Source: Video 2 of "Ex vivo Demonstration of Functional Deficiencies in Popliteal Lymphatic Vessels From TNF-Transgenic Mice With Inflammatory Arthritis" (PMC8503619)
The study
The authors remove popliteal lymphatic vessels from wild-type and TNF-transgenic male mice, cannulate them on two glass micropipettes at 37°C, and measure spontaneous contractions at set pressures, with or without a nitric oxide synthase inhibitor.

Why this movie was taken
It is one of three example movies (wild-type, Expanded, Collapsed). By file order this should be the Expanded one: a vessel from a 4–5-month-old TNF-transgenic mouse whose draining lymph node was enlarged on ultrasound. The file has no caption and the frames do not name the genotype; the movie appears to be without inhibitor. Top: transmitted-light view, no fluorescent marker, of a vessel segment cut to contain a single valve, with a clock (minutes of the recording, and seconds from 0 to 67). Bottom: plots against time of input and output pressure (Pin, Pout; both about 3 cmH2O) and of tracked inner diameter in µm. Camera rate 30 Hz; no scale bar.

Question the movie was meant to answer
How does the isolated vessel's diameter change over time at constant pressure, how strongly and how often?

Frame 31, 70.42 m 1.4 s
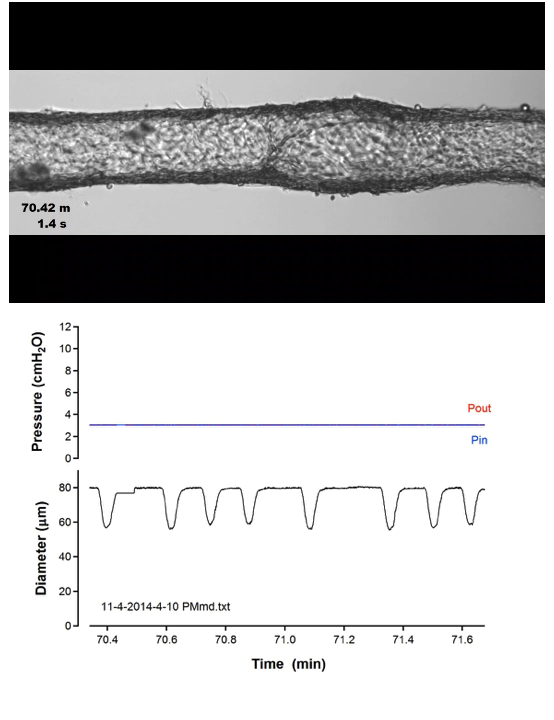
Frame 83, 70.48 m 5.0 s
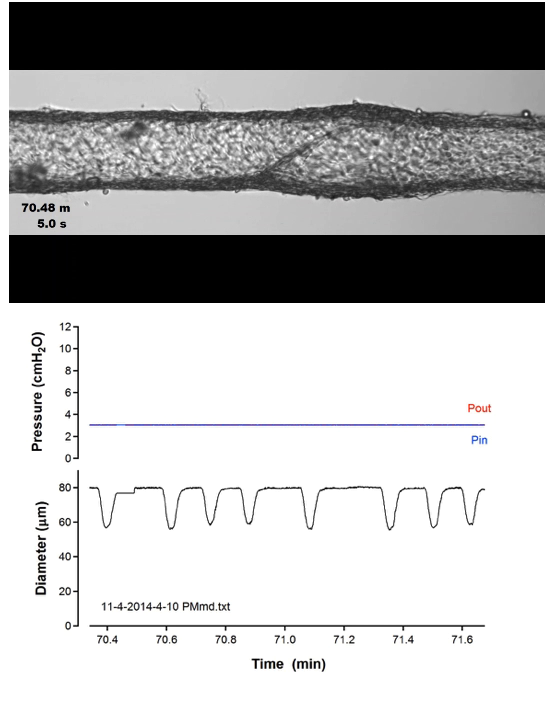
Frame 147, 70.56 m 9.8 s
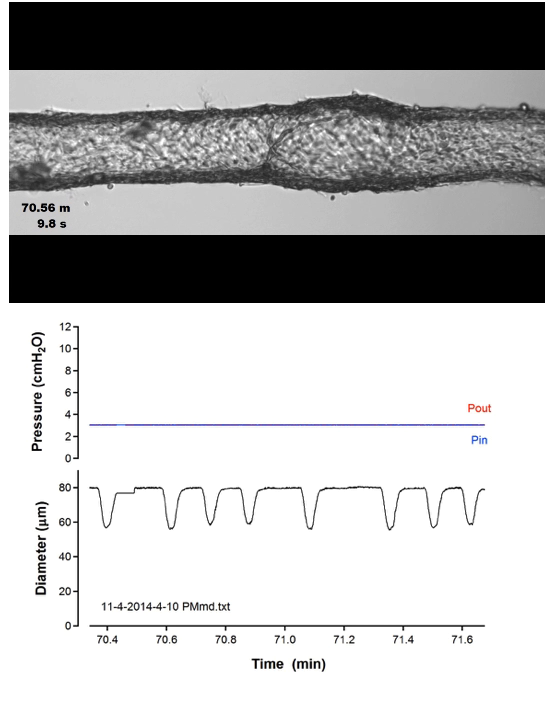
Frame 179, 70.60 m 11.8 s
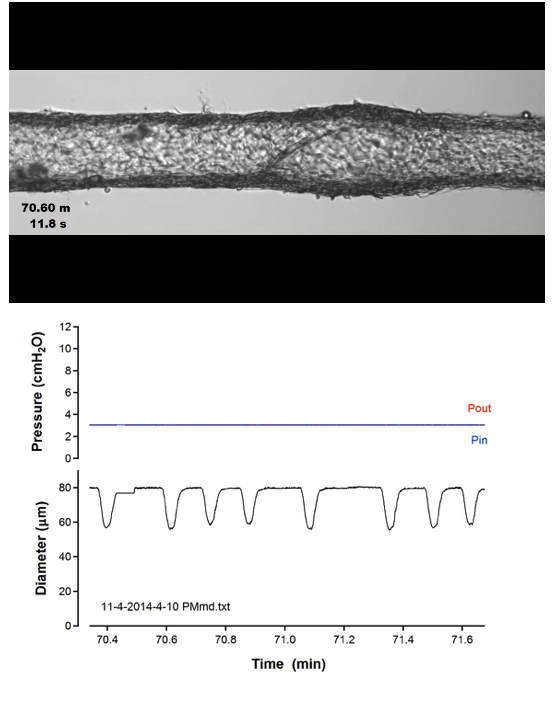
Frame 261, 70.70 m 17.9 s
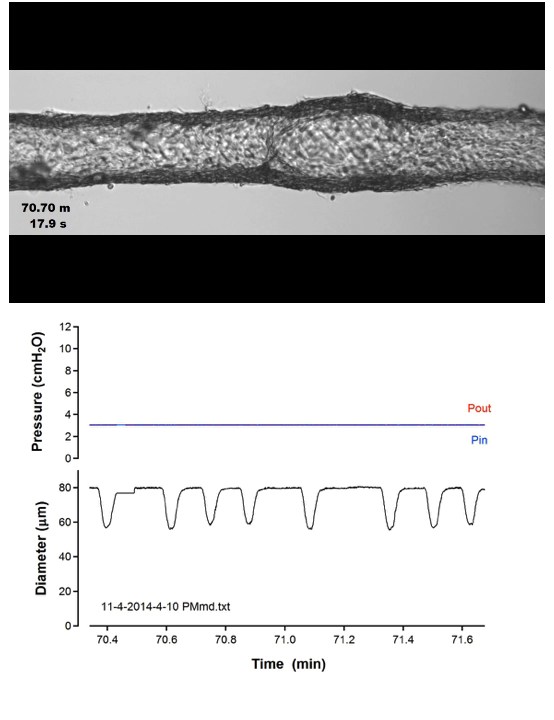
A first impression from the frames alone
The upstream tube squeezes while the valve already looks shut, so much of its stroke may be ejected backwards. Seen: in each beat the downstream tube narrows first and the leaflet bows upstream. The leaflet stays folded across the sinus entrance while the upstream tube is narrowest (10.8, 18.6, 47.8 and 63.2 s), and straightens only as that tube reopens (11.8, 19.9, 49.3 and 65.0 s). Known: forward ejection needs upstream pressure to exceed downstream pressure, so that the valve opens during the squeeze. Inference: with Pin equal to Pout, the upstream segment may expel its fluid toward the inflow pipette, and forward transfer would be limited to relaxation. A vessel with a good diameter stroke could then pump little net lymph, so ejection fraction alone would overstate pump output. Flow and sealing are not visible.

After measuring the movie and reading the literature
Lymph vessel squeezes against its own closing valve
In all eight filmed beats of one isolated lymph vessel from an arthritic mouse, the part beyond the valve squeezes first and the valve folds shut when roughly two thirds of the upstream squeeze is already done; whether fluid then goes backwards was not measured.

What cannot be tested comes first: there is no tracer and no pressure probe, so backward ejection is an inference. The first reader's title also failed as worded: in none of eight beats is the valve already shut when the upstream squeeze begins.

What is seen, in one vessel (Expanded TNF-transgenic by Fig. 1B), in eight of eight beats: the tube beyond the valve narrows 0.24 ± 0.07 s before the tube in front of it, a lag of only one to two stored frames but always the same sign. The near-valve sinus bulges by about 1%. The leaflet, straight and oblique at rest, moves slightly downstream, then swings about 33 pixels upstream and folds across the sinus entrance. It has made three quarters of that swing when 57-73% of the upstream lumen stroke is done (47-73% over three image rows), and stays folded past the upstream minimum, until reopening has begun. So about a third of the squeeze, not all of it, meets a folded valve.

The best account is a beat led from the outflow side that closes an open-biased valve by pressure (75%). The rival, a leaflet slackened by its narrowing annulus, has real support: leaflet position tracks upstream width, and the leaflet straightens while the sinus is still narrowing, in eight of eight beats. Against it, the leaflet takes different paths in narrowing and reopening in all eight beats and at all three rows, although coarse sampling may add to this. I put backward loss of the late stroke at 65%, and of most of the stroke at 45%.

The plotted diameter comes from the upstream tube: beat width matches that side, and after pairing film and trace by beat intervals alone, depth correlates 0.99 upstream and 0.64 downstream (n = 7). Clock and plot differ by 10 s. Fig. 1B draws its bars upstream and shows the folded leaflet without comment. Figs 2-5 give diameter-derived indices only.

Nothing links this to arthritis. No leaflet is visible in the other two movies, and neither shows a clear right-first lag (0.03 and -0.06 s). Retrograde bias at equal pressures is reported in rat vessels (PMC12148206), backflow from downstream-first contraction is in a model (PMC6650476), and so is the warning that contraction strength need not equal transport (PMC10692214). What remains is a measured example of known behaviour and a modest caveat for diameter-based pump indices. Beads or servo-null pressures on both sides would decide it.

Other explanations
(a) Slack leaflet: the narrowing annulus buckles the leaflet without adverse pressure. For: posture broadly tracks upstream width; it straightens while the sinus still narrows (8/8). Against: loop in 8/8 beats and at all three rows; at 0.94 of rest width the leaflet lies 5-16 px (mid row; 4-21 px over rows) further downstream on reopening than on narrowing; it bows upstream around a rounded sinus. Part of the loop could come from coarse sampling of the fast swing. About 22% as main cause.
(b) Image-plane effect: roll or shift shows another edge. Vertical shifts of several px and tuft axial shift up to 7 px exist, but the swing is about 33 px. About 8%.
(c) Forward ejection through a gap unseen in side view, at least in the early squeeze when the leaflet is open: cannot be excluded; about 10% for the late squeeze, about 40% for the early squeeze.
(d) TNF-specific pacing or valve defect: not testable (1 vessel with a visible valve); 5-10%, since retrograde bias is normal at equal pressures in rat vessels.

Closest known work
Nearest: PMC12148206 (opened, passages): rat mesenteric 3-4-valve segments, waves normally biased retrograde at equal Pin/Pout, antegrade when Pin is raised. Same: downstream-first beats at equal pressures. Differs: rat, several valves; leaflet posture not seen in passages read.
PMC6650476 (opened, passages): model; valves biased open, 'significant backflow as the downstream lymphangion contracts'; retrograde valve flow when contraction starts downstream and spreads upstream. Same mechanism, in simulation.
PMC10692214 (opened, passages): model; good contraction and working valves do not guarantee efficient transport; local pressure opposition causes backflow. Same caveat, knockout model.
PMC12714131 (opened, passages): mouse servo-null pressures peak at systole; no valve posture in passages read.
PMC8357335 (opened, keyword only): micro-particle velocimetry in isolated contracting vessels.
PMC3356777: not available. Bertram 2016 (contraction timing) and Davis 2011 (valve gating): seen in reference lists, not read.
Left as new: a filmed, measured example in one single-valve mouse popliteal segment, with the phase of leaflet folding, and the finding that the plotted diameter is from the upstream side.

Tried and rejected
Valve shut before the squeeze starts: 0 of 8 beats. Landmark drift as cause of the swing: too small. Pure dependence of leaflet on upstream width: loop in 8/8, three rows, though sampling may add to it. Other beat pairings of film and trace: interval error 4.2-4.3 s against 0.24 s. Repeated frames and end freeze: present, not the cause. Wild-type and Collapsed movies as valve controls: no leaflet. Wave speed: not claimed, sampling too coarse. Flow from wall texture: not attempted, no tracer.

